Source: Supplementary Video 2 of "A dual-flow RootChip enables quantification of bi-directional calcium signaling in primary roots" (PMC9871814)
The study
The authors grow Arabidopsis thaliana primary roots in a chip whose channels can deliver solution from the shoot side (differentiation zone) or from the tip side, to one or both sides of the root. They use it to study calcium signals under salt (NaCl) or drought-like (polyethylene glycol, PEG) osmotic stress.

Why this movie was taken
It is the condition with 20% PEG (in half-strength MS medium) applied to both sides of the root from the differentiation-zone end (inlets A and B). The 9-day-old plant expresses the calcium sensor G-CaMP3 (green, brighter when cytosolic calcium rises). Single panel, widefield epifluorescence, 5x lens. The root lies horizontally; the tapered end at right is taken to be the tip, though unlabelled. The printed clock runs from 0 to 2 min 58.7 s; this file has 95 frames, about 1.9 s apart if evenly spaced. The paper describes imaging for 180 s after treatment; the exact arrival of PEG is not marked. The printed scale bar is 200 µm (the caption says 290 µm).

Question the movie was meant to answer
Does calcium signal in the root change during PEG treatment from this end, and if so when, where and in which direction?

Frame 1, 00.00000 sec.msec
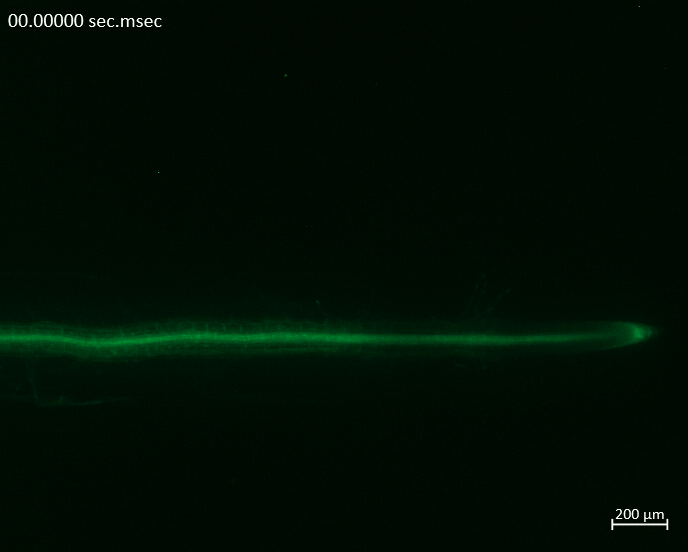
This Arabidopsis primary root is a set of nested cylinders: epidermis with root hairs, cortex and endodermis around a central stele, ending in a meristem covered by the root cap. Its cells normally hold cytosolic calcium near 100 nM, far below the wall and vacuole, so opening channels gives a fast signal. G-CaMP3 reports this because calcium-bound calmodulin grips its partner peptide and brightens the fluorophore. The experiment will bring 20% PEG to both flanks from the differentiation zone. PEG should draw water out and lower turgor; in other work, hyperosmotic stress opens calcium channels, with OSCA1 a proposed osmosensor, within seconds. The question is whether mature cells respond first and whether the signal travels toward the tip.

At clock zero the root looks to be near rest, though one frame cannot prove it and PEG arrival is unmarked. The sensor is strongest along the stele and in a small patch at the tip, probably the root cap region. Epidermal and cortical cells are dim, outlined by thin cytoplasm around large vacuoles, and root hairs are barely visible. The bright stele probably reflects narrow, cytoplasm-rich cells, sensor expression and summed out-of-focus light, not necessarily higher calcium, so changes over time matter more than this pattern.

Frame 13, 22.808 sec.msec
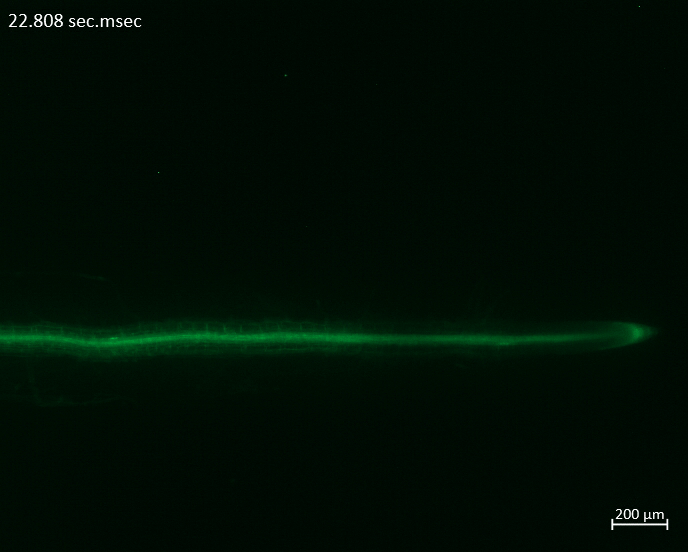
The root has not yet mounted an organ-wide calcium response. Across 22.8 s, sensor signal along the stele and in the outer tissues stays within a few per cent of its start, the tip patch dips slightly, and no front moves along the root. Either effective PEG has not yet reached these cells, or the early response is too small to stand out here.

Three small sites do respond. A cell group in or beside the stele, roughly 0.55 mm behind the tip by the printed bar, brightens within about 8 s and is still bright. Near the shootward edge of view, one outer cell lights up between about 9 and 19 s and then falls back; its glow stops sharply at a cross wall, and the hair joining it brightens with it, so this is probably a calcium transient in a single hair-bearing epidermal cell. The third site, beside the stele at the bend, appears at about 19 s and is clearer now. These could be local responses to a pressure change or early water loss. The first two start almost together about 2 mm apart, which argues against a simple wave from the mature end.

Most hairs near the tip fade, probably because flow or a slight focus shift moved them, but defocus cannot explain a glow bounded by one cell.

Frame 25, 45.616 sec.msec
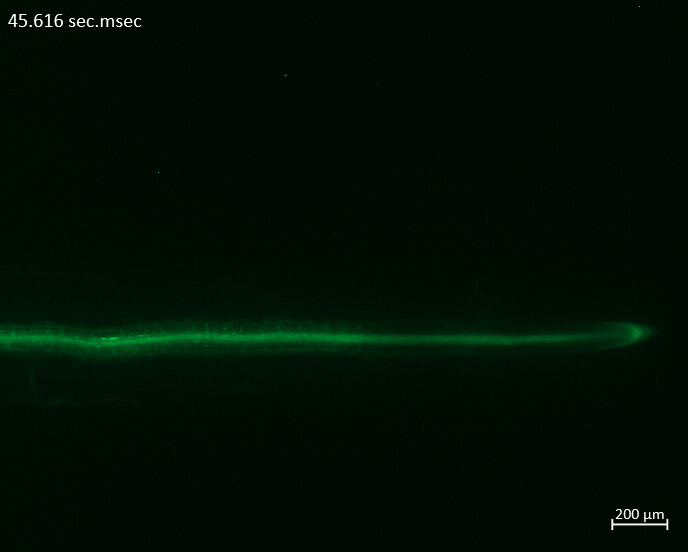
The calcium response is still made of separate cells, but they now dot the mature root. The group beside the stele at the bend keeps strengthening, and its bright streak lengthens along the root axis to roughly 90 µm, mostly shootward. A second group lights on the same stele margin about 100 µm farther tipward from about 34 s, and several dimmer cells beside the stele toward the shoot rise by about 45 s. Gaps between these groups suggest that each cell senses its own loss of turgor, although calcium or a messenger spreading through plasmodesmata within a file remains possible. The first streak's position at a curve also fits local mechanical strain.

The tip-side group is fading, with about half of its rise gone. Nothing visible links it to the mature sites, and the tip patch shows no rise, so there is still no tipward wave.

The stele in the mature half has risen about 5–17%, against 2–6% in most of the distal stele. If PEG has arrived, most cells have yet to respond strongly.

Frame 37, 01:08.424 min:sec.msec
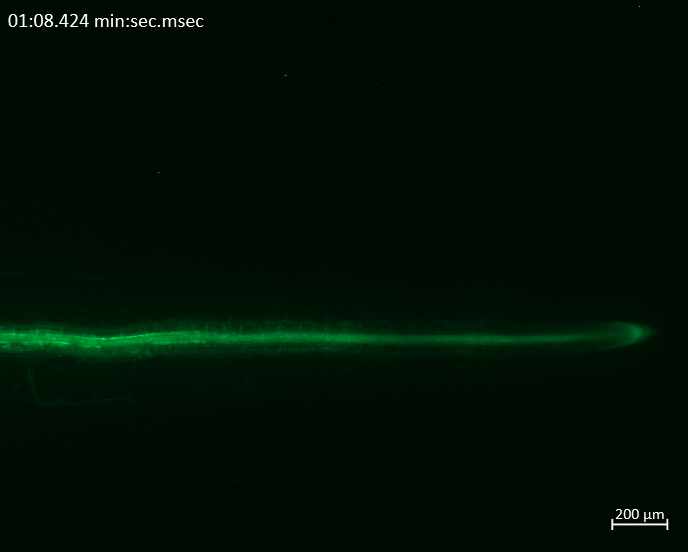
The mature root now recruits many cells into a calcium response, the first regional change in this movie. Between about 44 and 55 s, G-CaMP3 begins to rise almost together from the shootward edge of view to roughly 150 µm tipward of the bend, a stretch of about half a millimetre. The separate groups join, and both margins of the stele now carry bright elongated cells. At the shootward edge an outer file lights its cell outlines from about 49–55 s, nearly in step with the neighbouring stele. By 68 s the response reaches roughly 350 µm tipward of the bend, while the distal stele and tip patch show no new rise.

This regional order fits PEG lowering turgor first in mature cells, where calcium channels probably open. After the near-joint start, the leading edge advances at about 15 µm/s, far slower than the several hundred µm/s reported for salt-triggered root waves. Gradual PEG exposure or cell-by-cell water loss may therefore set the pace, although relay between cells remains possible. Response in straight stretches as well as at the bend means strain there cannot explain it alone, and single cells brightening unequally argues against a focus shift.

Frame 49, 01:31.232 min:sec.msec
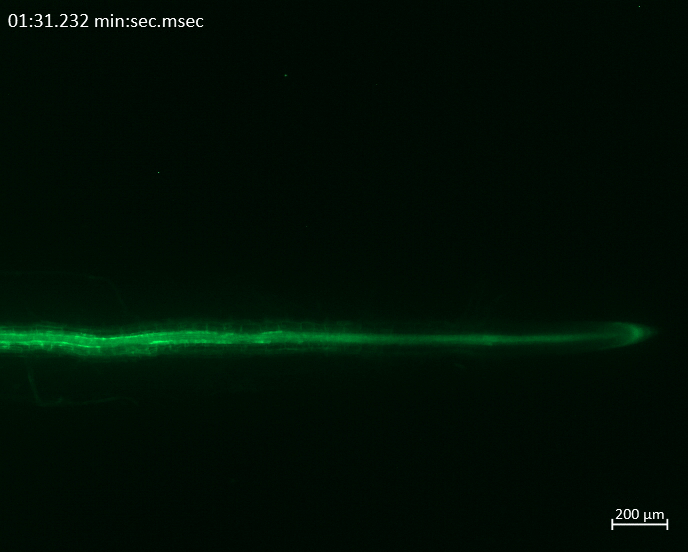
The calcium response is now a sustained, expanding zone that moves tipward through the mature root. Its leading edge reaches cells in or beside the stele roughly 600 µm tipward of the bend; this group emerges at about 84–87 s, well ahead of the earlier limit. The advance stays near 10–15 µm/s, and cells behind it remain bright, so channels probably keep admitting calcium while osmotic stress persists, rather than firing one brief pulse.

The two bright lines along the stele margins, already present shootward of the bend, now extend tipward of it. They probably mark files in endodermis, pericycle or outer vascular tissue, but widefield imaging cannot separate these layers. Outer cells join too, most clearly on one flank, where their outlines sharpen around the bend; their gain is smaller in absolute brightness but large relative to their dim start. The steady pace suits either PEG advancing along the channel or a relay between cells, and new groups still light unevenly.

Far ahead of the edge, a small group in or beside the stele about 0.6 mm behind the tip begins to brighten at about 76–84 s, close to but not exactly where the early tip-side transient occurred. The stele between stays dim and the tip patch does not rise, so this is a separate local event and the front has not reached the tip.

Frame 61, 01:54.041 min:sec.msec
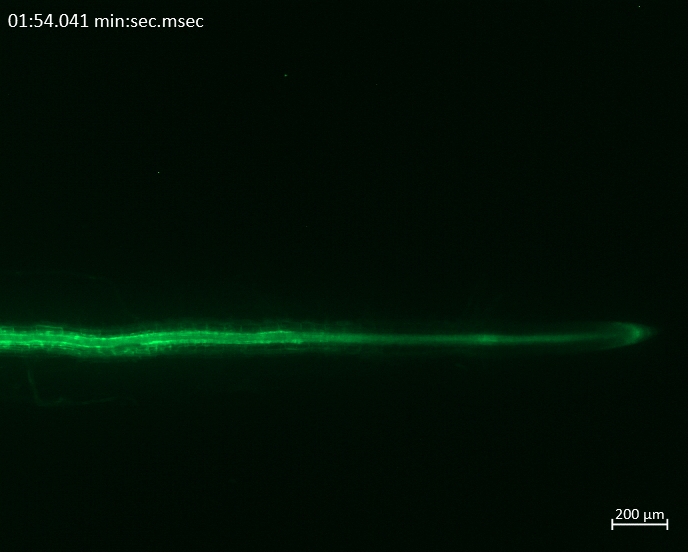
The calcium response is now filling in across the mature root more than advancing along it. Its leading edge moves about 90–110 µm tipward in 23 s, roughly 4–5 µm/s, so the earlier pace has dropped to about a third. PEG exposure or cell-to-cell relay may be weakening with distance, or cells farther on may lose water more slowly.

Behind that edge, G-CaMP3 brightens in more cells beside the stele and in outer files around and shootward of the bend. The first bright streak at the bend stands out less only because its neighbours catch up; it is itself still brightening slightly. Recruitment is therefore spreading across the root's radius, and over most of the zone calcium entry probably still outpaces removal.

The small group about 0.6 mm behind the tip continues to brighten and is about at its peak at 114 s, roughly a third above its resting signal. The stele between it and the main zone stays dim, suggesting locally sensitive cells rather than arrival of the front. The tip patch shows almost no change yet.

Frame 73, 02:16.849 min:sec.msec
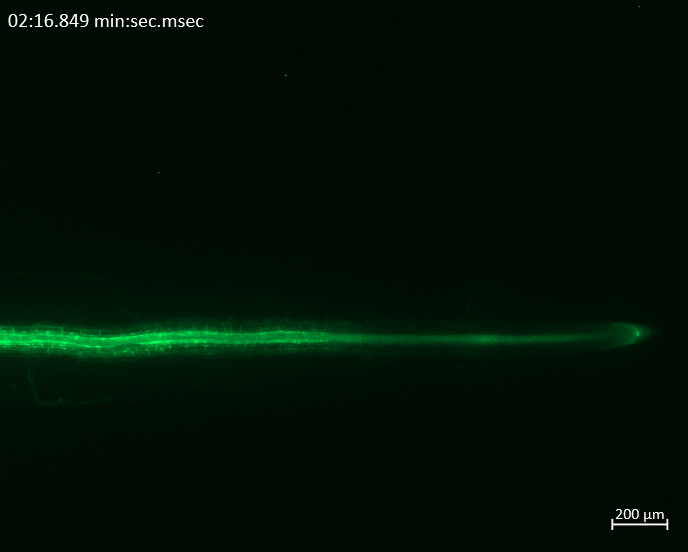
The mature root is holding its calcium response, while the boundary moves tipward by a block of cells rather than a smooth glide. The visible edge gains roughly 80–90 µm, because one further stretch of the stele, already starting to rise near 110 s, becomes clear at about 118–125 s and keeps brightening to 137 s behind a sharp limit. That fits recruitment of whole cells or short files, each probably crossing a turgor threshold and then filling over tens of seconds, better than a smoothly diffusing signal.

Behind the edge, G-CaMP3 stays high along the stele and is still climbing near the shootward edge. Outer files tipward of the bend show their cell outlines and cross walls more clearly, while those on one flank at the bend stop rising. Calcium entry therefore probably matches or exceeds removal in most cells.

The group about 0.6 mm behind the tip is fading, though much of its rise remains. From about 118 s a compact bright point appears in the tip patch, brightens by about a third by 130 s and persists. Its flanks stay nearly constant, so it is more likely a calcium rise in one or a few root cap cells than a focus change. The stele between remains dim, so the main front has not arrived there.

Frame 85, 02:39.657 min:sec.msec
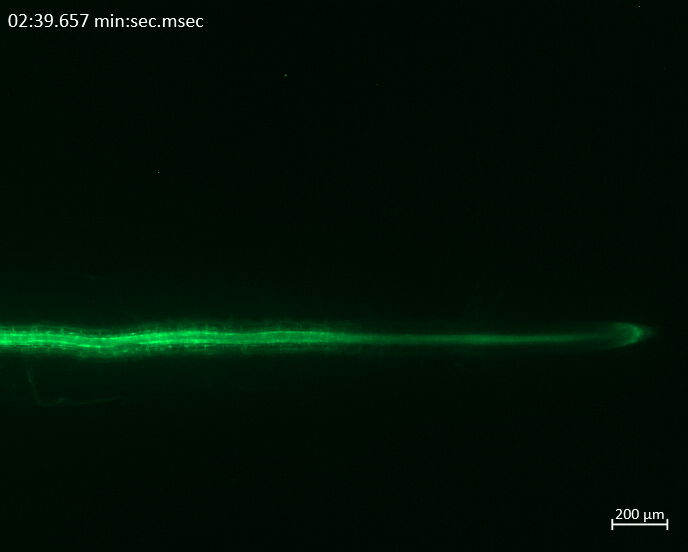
The mature root is sustaining its calcium response, and the tipward spread has almost stalled. The leading edge along the stele gains only about 25 µm in 23 s, roughly 1 µm/s, and G-CaMP3 behind it stays high. Calcium entry and removal are probably near balance beside the stele while the cells remain water-stressed, which is unlike a brief, self-propagating spike.

The outer tissues are now splitting in two. Outer files tipward of the bend still brighten modestly on both flanks, and their cross walls show farther along the root; in these vacuolated cells the sensor sits in a thin cytoplasmic layer, so a calcium rise outlines each cell. On one flank around and shootward of the bend, where outer cells brightened early, the signal has begun to fall by roughly a tenth, so removal there probably now exceeds entry. Stele glow spreads sideways in widefield and blurs the radial order, but outer cells at the shootward edge joined almost with the stele, so the response does not simply start inside and move out.

The bright point in the tip patch has now dimmed to its earlier level, so it was transient, and the group 0.6 mm behind the tip has nearly faded. The distal stele stays dim: the main response has not reached the tip.

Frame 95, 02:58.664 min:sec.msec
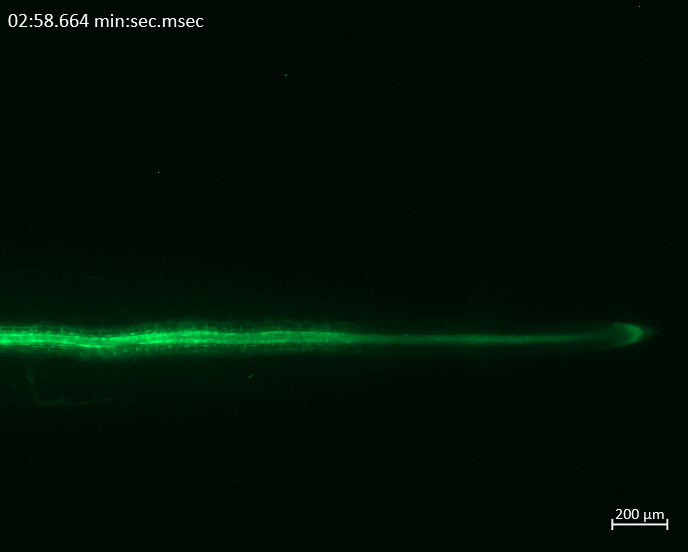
The mature root ends the movie with calcium still high beside the stele and tipward spread nearly stopped. Over these 19 s the leading edge gains only about 15–30 µm. G-CaMP3 stays bright along the stele, so entry and removal probably remain near balance under continuing water stress, but outer cells on one flank around and shootward of the bend keep falling, to roughly a quarter below their peak. The sustained response therefore belongs mainly to the inner files.

For the movie's question, the regional response begins at about 44–55 s in mature tissue and spreads tipward to roughly 850 µm beyond the bend by the printed bar. It slows as it goes and stops about 1.1 mm short of the tip, where tissue just behind the patch brightens only slightly. If the caption's 290 µm is right, distances and speeds rise by nearly half. The slowing argues against a self-renewing wave. In the study's flow-only movie from the same inlets, a different and dimmer root stays within a few per cent along its length, so flow alone is an unlikely cause of the main response; PEG delivery and cell-to-cell relay still cannot be separated, because PEG arrival is unmarked.

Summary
Root cells keep cytosolic calcium low, so opening channels gives a fast rise that G-CaMP3 reports. PEG should draw water out, lower turgor and probably open such channels. For about 44 s this root shows mainly local events: a transient group 0.55 mm behind the tip within about 8 s, a single hair-bearing outer cell near the shootward edge of view at about 9–19 s, and cells beside the stele at the bend from about 19 s, with others joining on the same margin. Between about 44 and 55 s, roughly half a millimetre of mature root begins to rise almost together, along both stele margins and in some outer cells. The response then spreads tipward at about 10–15 µm/s until 91 s, slows to 4–5 µm/s, advances by a block of about 80–90 µm of stele near 110–125 s, and nearly stalls at about 1 µm/s. Signal beside the stele stays high to 178.7 s, probably because entry and removal nearly balance, while outer cells on one flank peak at about 115–140 s and fall by roughly a quarter. The edge ends roughly 850 µm tipward of the bend. The distal stele and tip patch show only brief or slight local rises.

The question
Largely answered for when and where. Calcium signal rises in the mature root, regionally from about 44–55 s, and the responding zone extends from the mature end toward the tip without reaching it. Compare 45.6 s (separate groups), 91.2 s (many files), 136.8 s (farther tipward) and 178.7 s (nearly stalled, with the distal stele dim). The direction is clear for the region, though its first half millimetre starts almost at once and single cells fire earlier. The study's flow-only movie from the same inlets shows a root that stays within a few per cent, which makes flow alone an unlikely cause, although it is a different and dimmer root. PEG arrival is unmarked, so PEG delivery and relay between cells remain possible pacemakers. The scale mismatch leaves distances and speeds uncertain by nearly half.

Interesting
The response stalls about 1.1 mm from the tip. The same-side salt movie also stops about 1.25 mm from its tip, and when PEG comes from the tip end both the tip region and the mature root respond while a zone about 0.85–1.25 mm back responds late and weakly. This hints at a developmental stretch that responds poorly, such as a change in endodermal barriers or osmotic sensitivity. In the one-sided PEG root, however, the weak zone lies nearer the tip, and the tip itself responds, so the reach of PEG is not excluded. The stall is clear, its cause uncertain. Flowing a tracer with PEG, staining barriers and imaging longer would separate these.

Isolated cells fire far from the front: two neighbouring groups 0.55–0.6 mm behind the tip (within about 8 s, then from about 80 s, peaking at 114 s) and a compact point in the tip patch (about 118–155 s). The salt root also flashes at its tip, and the flow-only root does not, so these may be sensitive cells responding to stress rather than to flow. Confidence is moderate for the events and low for the cause. Repeated flow-only and PEG pulses on one root with confocal imaging would test it.

Signal is strongest along two lines at the stele margins and lasts longer there than in outer cells on one flank. Endodermis, pericycle or outer vascular cells may respond in a more lasting way. Confidence is moderate for the pattern and low for cell identity. Outer cross walls in the mature zone stay in place to within about 1 µm, so gross lengthwise shrinkage is not seen, but sensor concentrated by water loss could still add to the brightness. Cell-type-specific ratiometric sensors would test both.

